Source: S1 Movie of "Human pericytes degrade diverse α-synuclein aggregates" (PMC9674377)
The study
The authors culture primary human pericytes (vascular mural cells) from adult brain tissue, expose them to five fibrillar forms of α-synuclein (Fibrils, Ribbons, fibrils65, fibrils91, fibrils110), and follow the cells and the protein by live imaging, immunolabelling and western blot.

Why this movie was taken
It is the live recording for the form called Fibrils, made from full-length human α-synuclein and fragmented by sonication. Pericytes in a dish were given 100 nM Fibrils tagged with the dye ATTO-647 for 4 h, washed, and filmed in an incubator microscope (20x) at 37°C. Red is the tagged α-synuclein. Left panel: red alone. Right panel: red over a greyscale transmitted-light view of the cells. The printed clock, apparently hours:minutes, runs from 00:00 to 119:00; the methods give one image every 5 min, but the file seems to hold about one every 20 min. The scale bar's length is not given, nor is the donor.

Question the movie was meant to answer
Where is the tagged α-synuclein relative to the cells, does its appearance or amount change over about five days, and how do the cells behave meanwhile?

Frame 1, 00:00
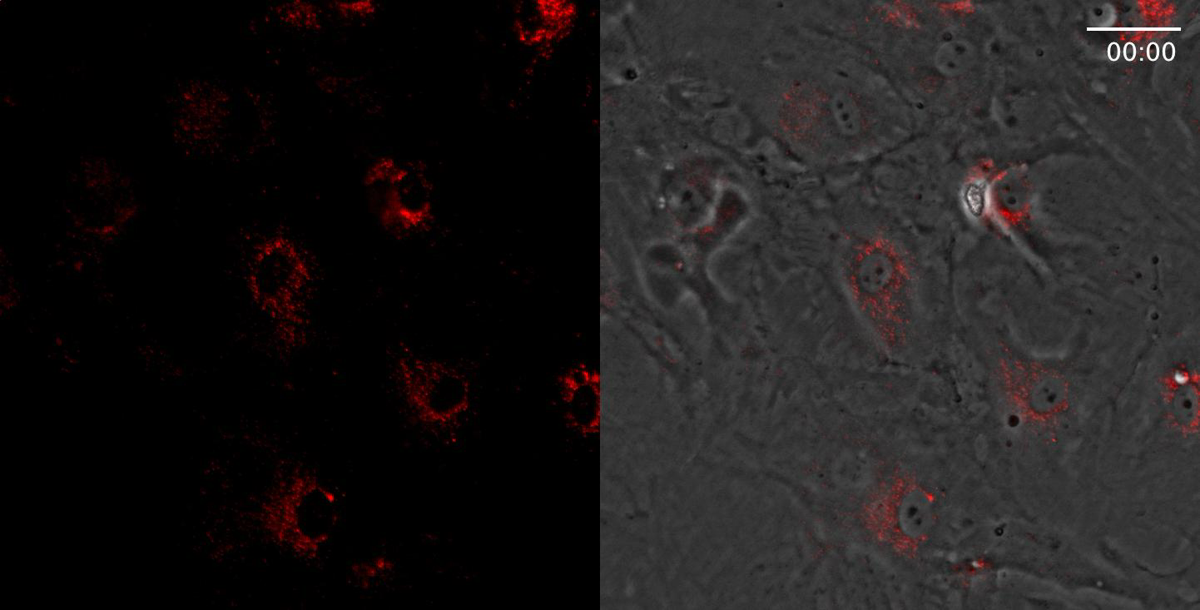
Pericytes are contractile mural cells that wrap brain capillaries, support the blood-brain barrier and take up material from their surroundings. Here they grow as a flat sheet of broad, overlapping cells, with oval nuclei and dark nucleoli visible in transmitted light. They were given sonicated α-synuclein fibrils for 4 h and then washed, so the cells must now deal with a largely fixed load. In other cell types such fibrils enter by endocytosis and travel to lysosomes, where the protease-resistant amyloid core can be slow to digest. The movie asks whether pericytes keep, break down, lose or pass on this load, and whether they tolerate it.

At the start, the cells have already gathered α-synuclein into many fine puncta packed around the nucleus, leaving the nucleus itself as a dark hole. This pattern fits endosomes and lysosomes, though no marker confirms it, and some fibrils could still be stuck to the surface. The load is very uneven: a few cells are heavily filled, while many neighbours carry little detectable label, probably reflecting differences in uptake. Most cells look well spread; one heavily loaded cell lies against a refractile, contracted body that could be a rounded cell or debris. The dye reports where the tag is, not whether the fibril is intact.

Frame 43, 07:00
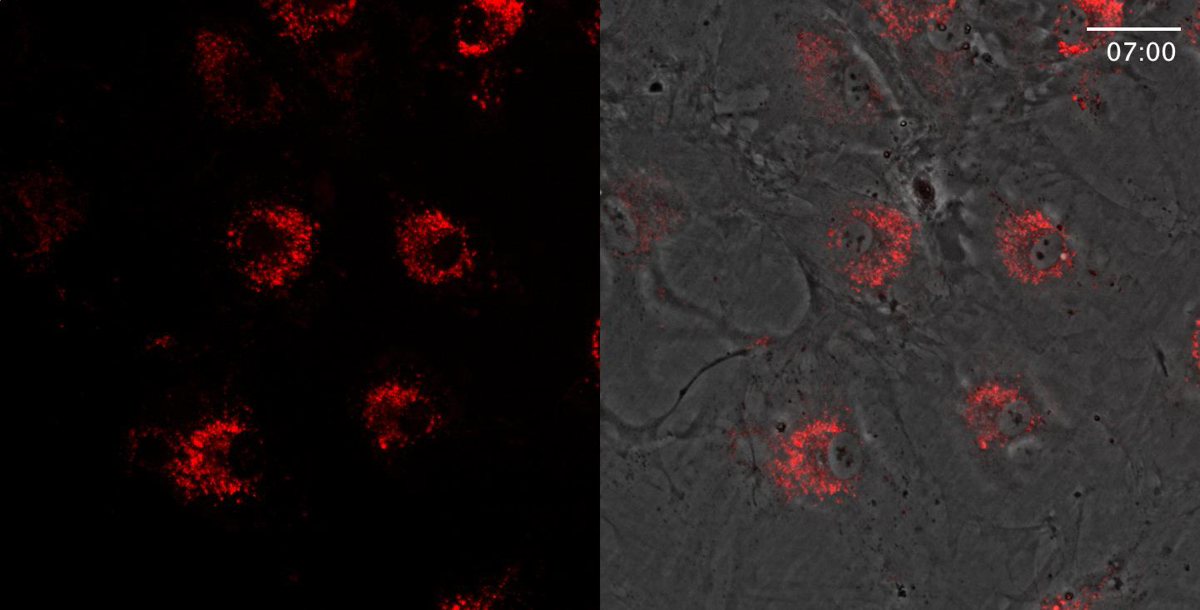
The pericytes are drawing their α-synuclein inward and packing it into coarser, brighter puncta on one side of the nucleus. In the lowest heavily loaded cell, puncta scattered through the cytoplasm over the first two hours form a dense crescent by about 04:00–04:40. This fits dynein-driven transport toward the centrosome and fusion of endosomes with lysosomes, though neither is labelled. Crowding is not the whole story, because the total signal of each of six cells followed also rises, about 1.8- to 2.5-fold, reaching its peak between 3 and 8 h; the first 80 minutes hold between a third and three quarters of that rise. After washout little new fibril should remain to take up, so dye regaining brightness as packed fibrils loosen, capture of fibrils left on the dish, or settling of focus and light are the likelier causes, and the movie cannot separate them.

The puncta travel with the cells as they crawl and stay out of the nuclei, which strengthens the case that most label is internal. Loaded cells remain spread and motile, and beside a weakly labelled cell a broad, rounded lamella opens by 06:00. The refractile body noted earlier is separate from the heavily loaded cell: it darkens and stays behind as that cell moves clear, so it is probably debris or a dead cell.

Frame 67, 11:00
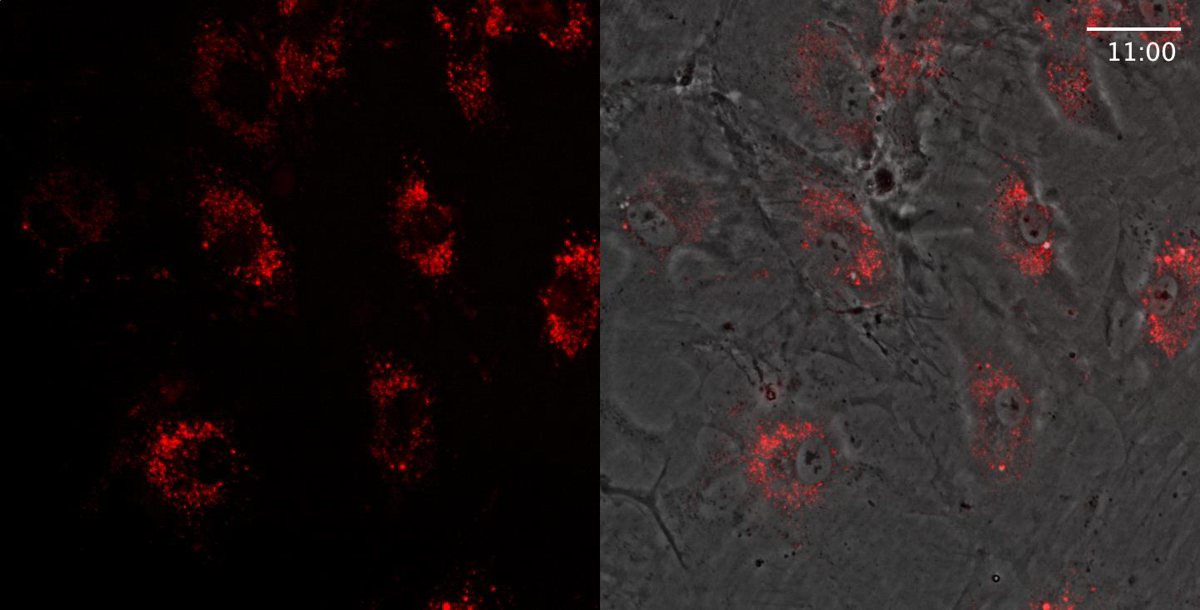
The pericytes are rearranging their α-synuclein compartments as they change shape, and their total signal has begun to fall from its early peak. In the upper-right of the four central loaded cells, puncta surround the nucleus until about 10:20, then separate into two caps at opposite poles by 11:00. The cell below it elongates over the same period, stringing its puncta out along both sides of the nucleus. In the lowest heavily loaded cell, the crescent gradually wraps further around the nucleus. The one-sided packing described earlier is therefore a passing arrangement, not a settled endpoint.

Motor-driven transport and squeezing of the cytoplasm as cells narrow probably both contribute. Some puncta look larger and more widely spaced, which would fit endosome–lysosome fusion. Across the four cells the summed label is about 10–40% below its peak at 11:00, so more than spreading is involved; early breakdown, release or focus could each account for it. Nuclei stay free of obvious label. A heavily loaded cell crawls into view from the side after 09:00, so a large load does not prevent migration.

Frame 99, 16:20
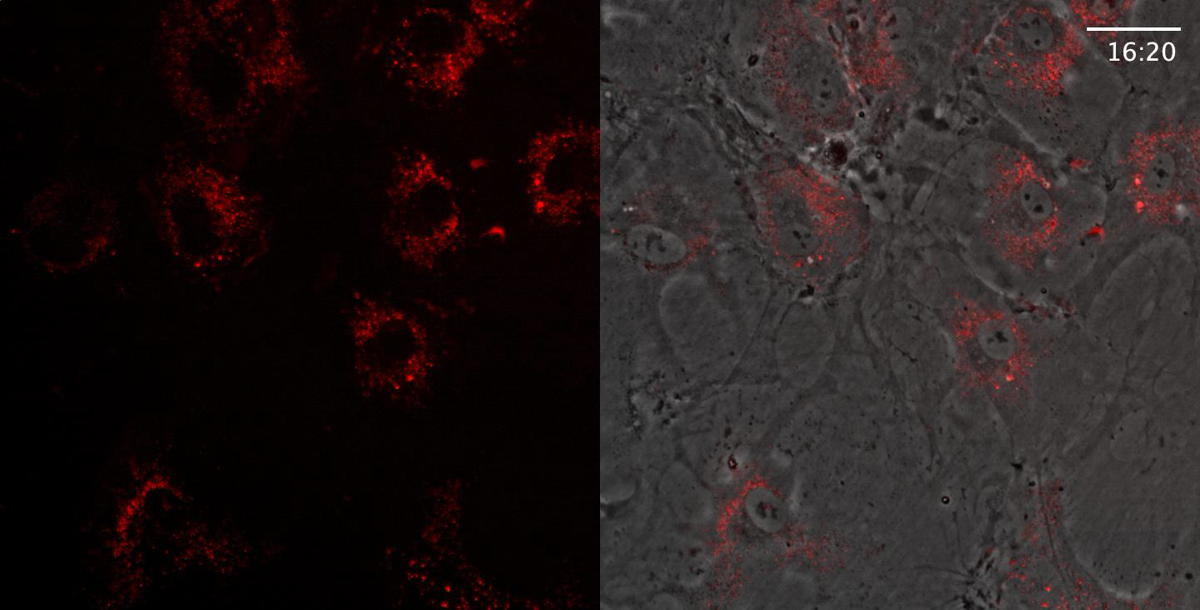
The pericytes are spreading and turning, and most of their α-synuclein stays packed around the nuclei, but a small amount of label now lies outside these pools. The heavily loaded cell at the side of the field moves inward until about 14:00, carrying a blurred bright clump at its margin. It then reverses, and by 15:20 the clump has parted from it and remains in the gap near the upper-right central cell. A second labelled fragment appears from 13:20 beside that central cell's nucleus, on dark granular material, and draws out into a streak by 14:40. These could be detached cell pieces, released material or label-coated debris dragged by the cell; the movie shows no transfer into a neighbour.

The two polar caps described earlier rejoin around the nucleus by about 14:40, and the elongated cell below rounds up, so both layouts were reversible. The lowest loaded cell's crescent thins into a narrow arc with trailing puncta. In the left and upper-right central cells the summed label changes only by about a tenth, so spreading of puncta explains most of their dimming. The lowest cell loses about half of its total, though it is crawling toward the field's corner, where weaker illumination may add to any real loss. Finer puncta in several cells weaken the case for progressive fusion.

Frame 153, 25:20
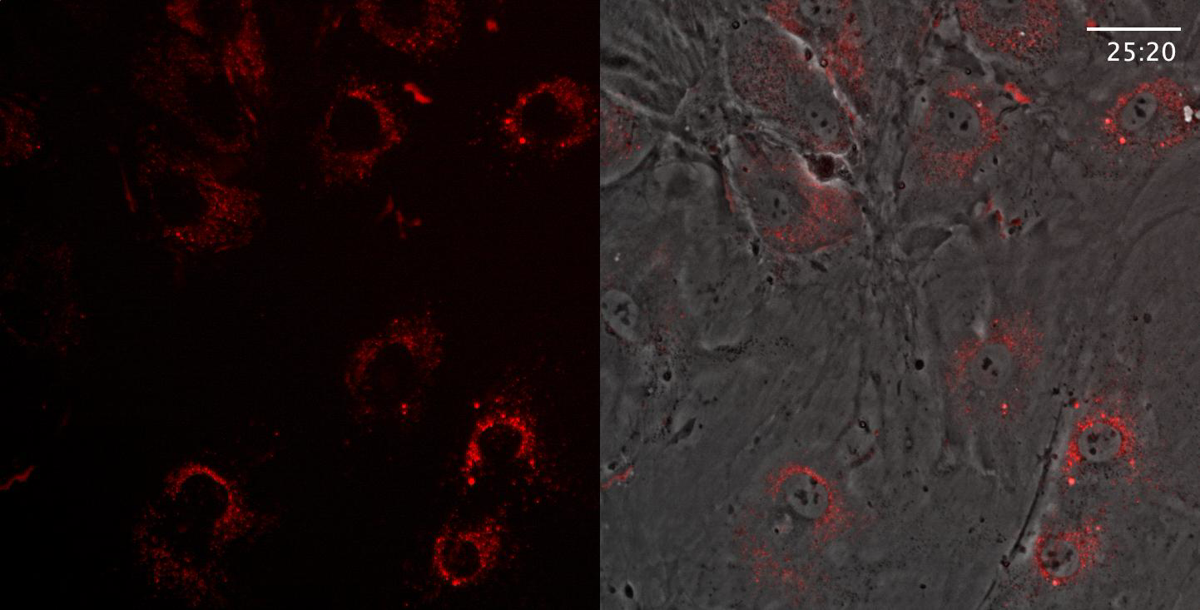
The pericytes still hold α-synuclein in perinuclear puncta a day after washout, while some label now sits in stable bodies outside these pools. The two fragments beside the upper-right central cell join by 18:00 into one elongated, bright body that stays compact as that cell moves away. A dimmer cluster coincides with dark material between the central cells. A third body appears beside the lowest loaded cell at about 19:20, against a small round dark object, then drifts off by 22:00 and stretches into a streak near the field edge. This favours label-bearing debris, probably pushed or carried over the sheet, although its source is unknown; no uptake by a neighbour is visible.

In the lowest loaded cell, the crescent shifts to the opposite side of the nucleus, so its vesicles remain mobile, yet its total signal is about half of the 04:00–08:00 peak at much the same place in the field. Two heavily loaded nuclei enter together from below by 18:40 and move apart by 25:20; no rounding or mitosis is seen and no boundary between them is resolved, so they could be two cells or one cell with two nuclei. They retain bright, coarse puncta, whereas the weakly labelled cell on the left nearly fades from detection. Spreading, focus or gradual breakdown could explain that fading, but loss is clearly not uniform.

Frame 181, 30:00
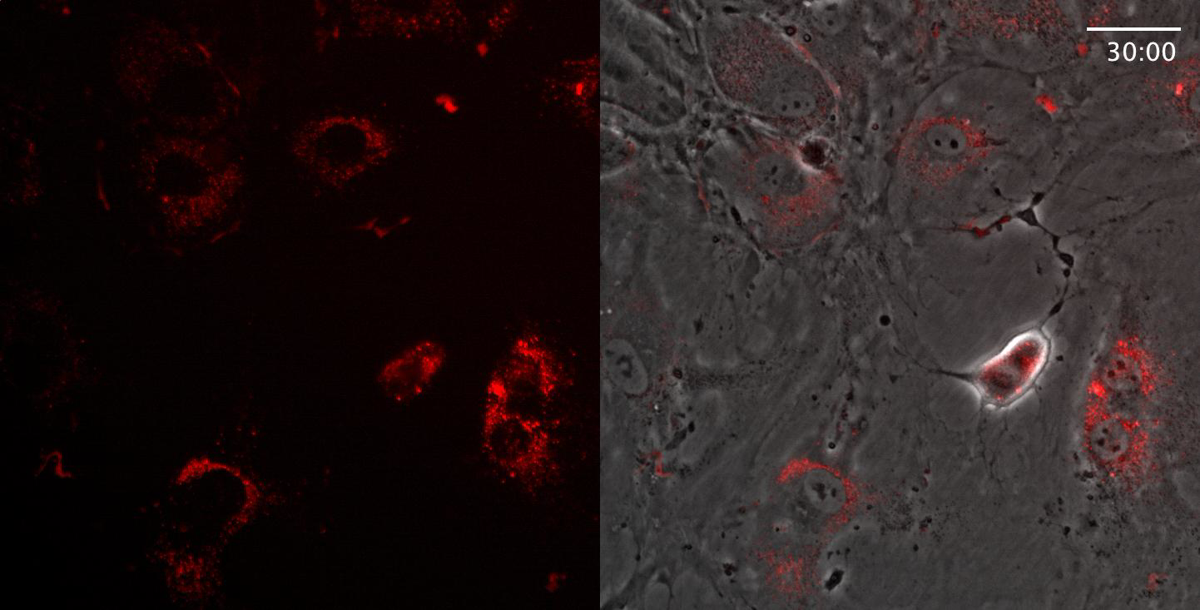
One moderately loaded pericyte has abruptly withdrawn from the sheet, and another at the field margin has probably just divided. The marginal cell rounds up with its α-synuclein at 27:40; by 28:00 two bright-edged bodies lie on either side of a cleft, and at 28:20 each carries label, after which one leaves the view. This fits mitosis, with both daughters receiving label.

The second cell is still spread at 28:40 and narrows by 29:20. By 30:00 it is a compact, refractile body, tethered by thin processes that probably include retraction fibres. Its α-synuclein contracts with it, and its summed label changes little, so the brighter, less resolved signal reflects the same load in a smaller, thicker cell, not new uptake. Entry into mitosis and cell death would both look like this so far; two daughters or blebbing would decide. More heavily loaded neighbours stay flat, so load alone does not explain it.

The two heavily loaded nuclei that had separated move back together, their puncta forming one envelope around both and a bright clump condensing beside the upper nucleus by 28:40. Overlap of two cells or a shared cytoplasm would both look like this without visible membranes.

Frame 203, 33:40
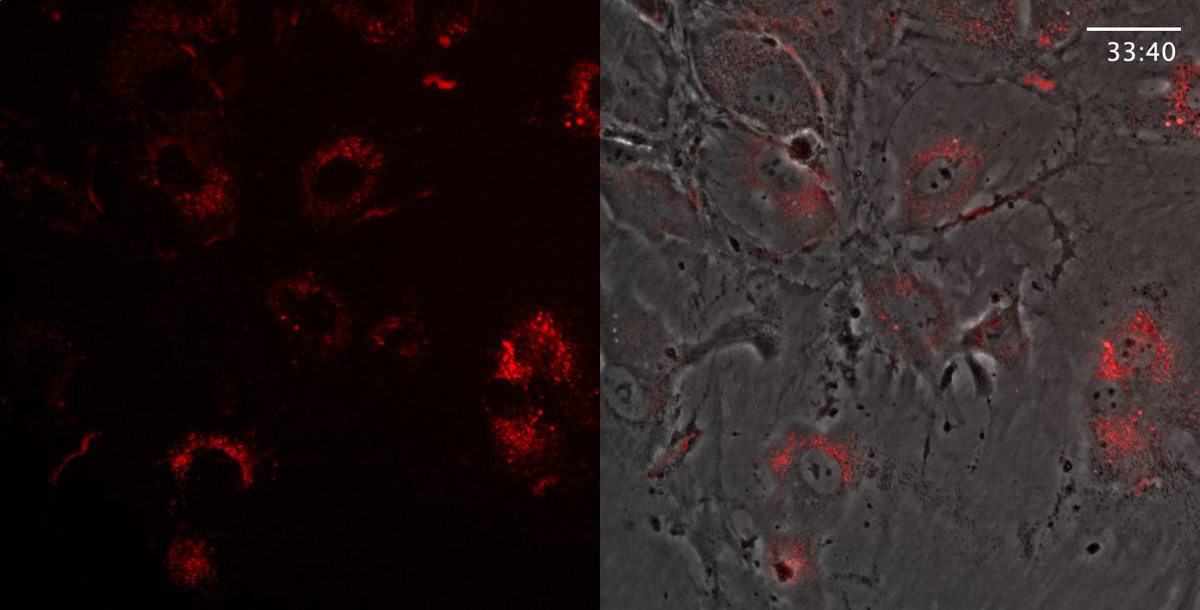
The pericyte that rounded up was dividing, not dying. By 30:20, within 20 minutes of the rounded stage, two bodies lie side by side, each with its own α-synuclein puncta, and both flatten over the next three hours into cells with visible nuclei and nucleoli. One spreads early and has a loose ring of puncta around its nucleus by about 33:00, while its sister stays narrower and partly contracted.

Division therefore splits the load: the vesicles are shared between the daughters, probably by cytoplasmic partitioning as the cell cleaves. The split looks unequal, with roughly five parts of the signal in the early-spreading daughter to three in its sister, and this ratio holds while their shapes change. Each daughter looks dimmer because it inherits only part of the label and spreads it over a thinner cell, so this dimming needs no degradation. A moderate load did not block mitosis here.

In the heavily loaded pair of nuclei, puncta withdraw from around the lower nucleus and gather below it, separating the two pools again, although no boundary between two cells appears. Label outside the perinuclear pools persists: one cluster is drawn out along a dark strand beside the upper-right central cell, and the body that had drifted away from the lowest cell is back and stretched into a streak by 33:40.

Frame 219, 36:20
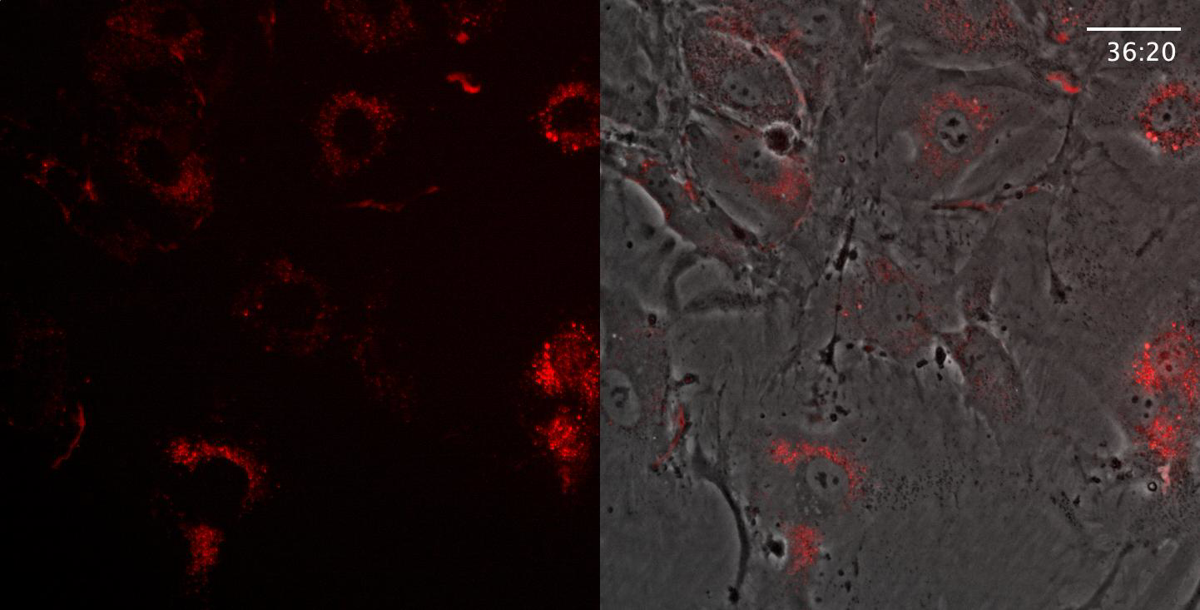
The second daughter is now finishing its return to the sheet, and its α-synuclein fades as it flattens. At 33:40 it was still narrow, with a compact cluster of puncta. Most of the dimming comes by 34:40, and by 36:20 only faint, scattered puncta remain in a broad, elongated cell. Loss of contrast that tracks spreading so closely points to dilution over a thinner cell, not digestion, so cell shape strongly affects apparent load. At the left, the streak of label lies on a dark, narrow strand. It is the same detached body that drifted away from the lowest loaded cell a day after washout, now stretched and still bright, not a cell gathering its puncta.

The upper-right central cell crawls away while its puncta form a more even ring; the elongated label outside that ring stays behind, supporting its detachment. Below the lowest loaded cell, a compact cluster keeps its puncta as the dark body over it moves aside, so it was not simply label on that debris; it may be a second pool of the same cell. The heavily loaded pair of nuclei moves toward the field edge, still surrounded by bright puncta.

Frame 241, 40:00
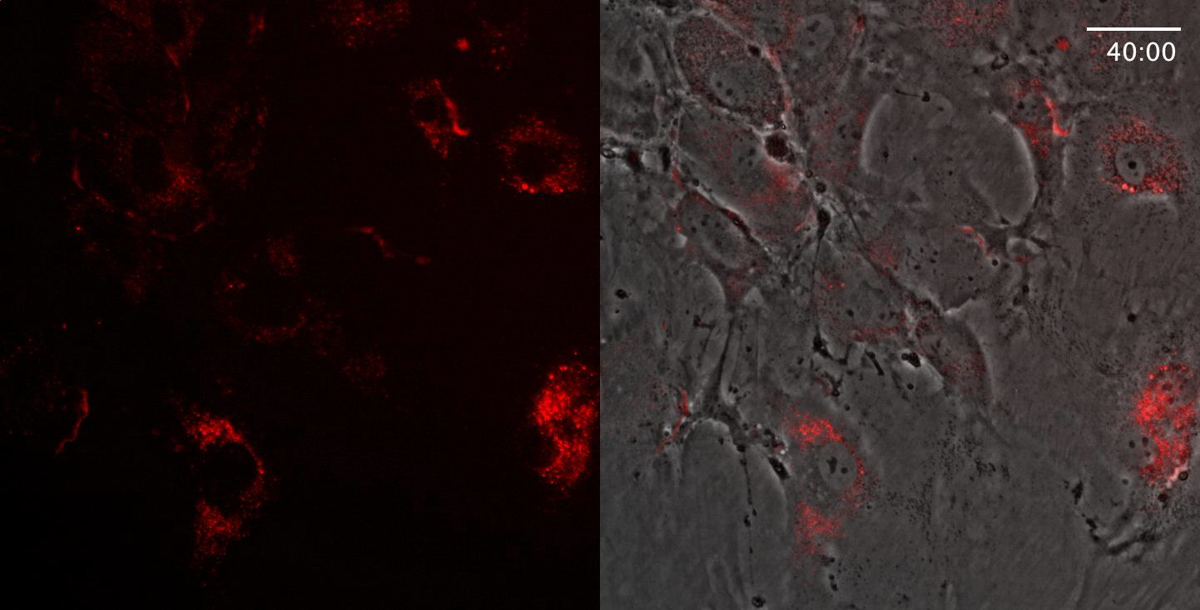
The upper-right central pericyte divides, so another moderately loaded cell splits its α-synuclein between daughters. It is still largely flat at 37:00, drawn into a spindle around its nucleus by 37:20, round at 37:40, and has become two refractile bodies by 38:00, each with label. The rapid contraction probably reflects mitotic loss of adhesion, and thin retraction fibres cross the vacated area. At 38:00 the two bodies hold fairly similar shares, near 45 to 55%. By 40:00 one daughter has spread to the left with faint, dispersed puncta, while its sister has moved right and keeps a brighter cluster, a contrast that owes more to differences in spreading than to the split itself.

The bright elongated body lay at the dividing cell's tethered end and did not split with the puncta, so it is distinct from the vesicle pool. The right daughter now lies against it, without clear uptake.

In the lowest loaded cell, both clusters now bracket one nucleus, supporting two pools in one cell. The heavily loaded pair's pools merge visually again near the edge.

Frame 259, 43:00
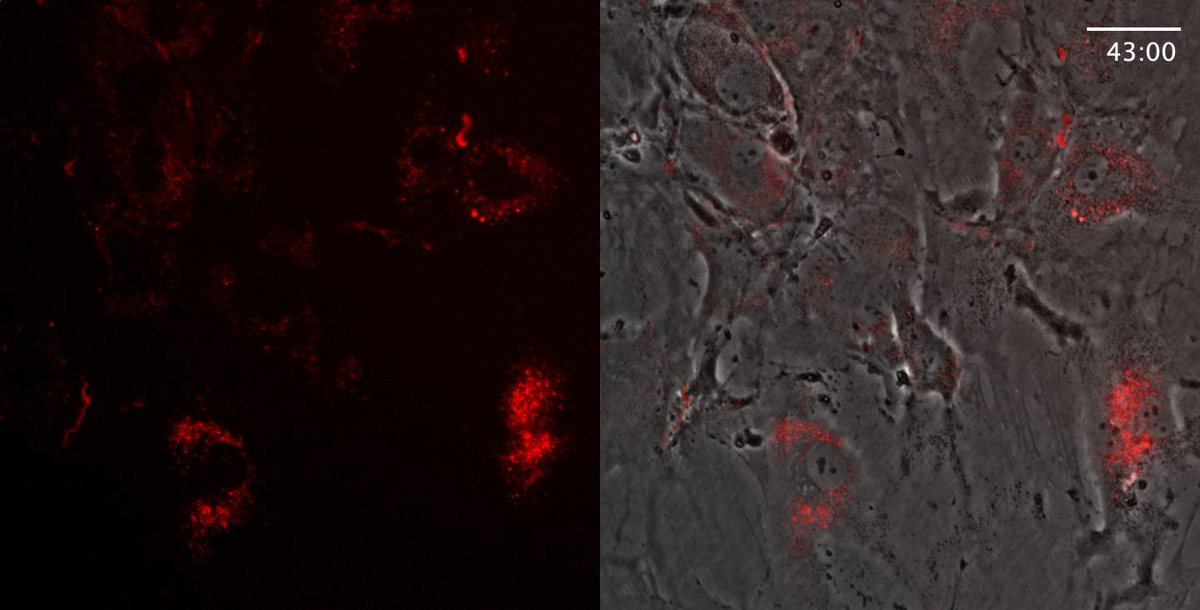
The right daughter of the recent division spreads, and its α-synuclein disperses with it. At 40:00 it is narrow, with a bright cluster; by 43:00 it is broader, with a visible nucleus and nucleoli and dimmer, scattered puncta. Delayed spreading therefore explains at least part of its earlier brightness, weakening the case for unequal sharing. Surrounding cells meanwhile close most of the clear area left after the division.

A more heavily loaded pericyte crawls in from the right to meet this daughter, its nuclear ring stretching into an uneven patch. The detached elongated body ends up between them, bent but still bright and distinct, with no visible uptake by either.

The heavily loaded pair reverses inward, still bright, its two pools touching in a column. A weakly labelled central cell draws in its broad lamella by about 42:00, becoming darker and ragged-edged; this could be migration, early mitosis or damage. The lowest loaded cell keeps both clusters around one nucleus.

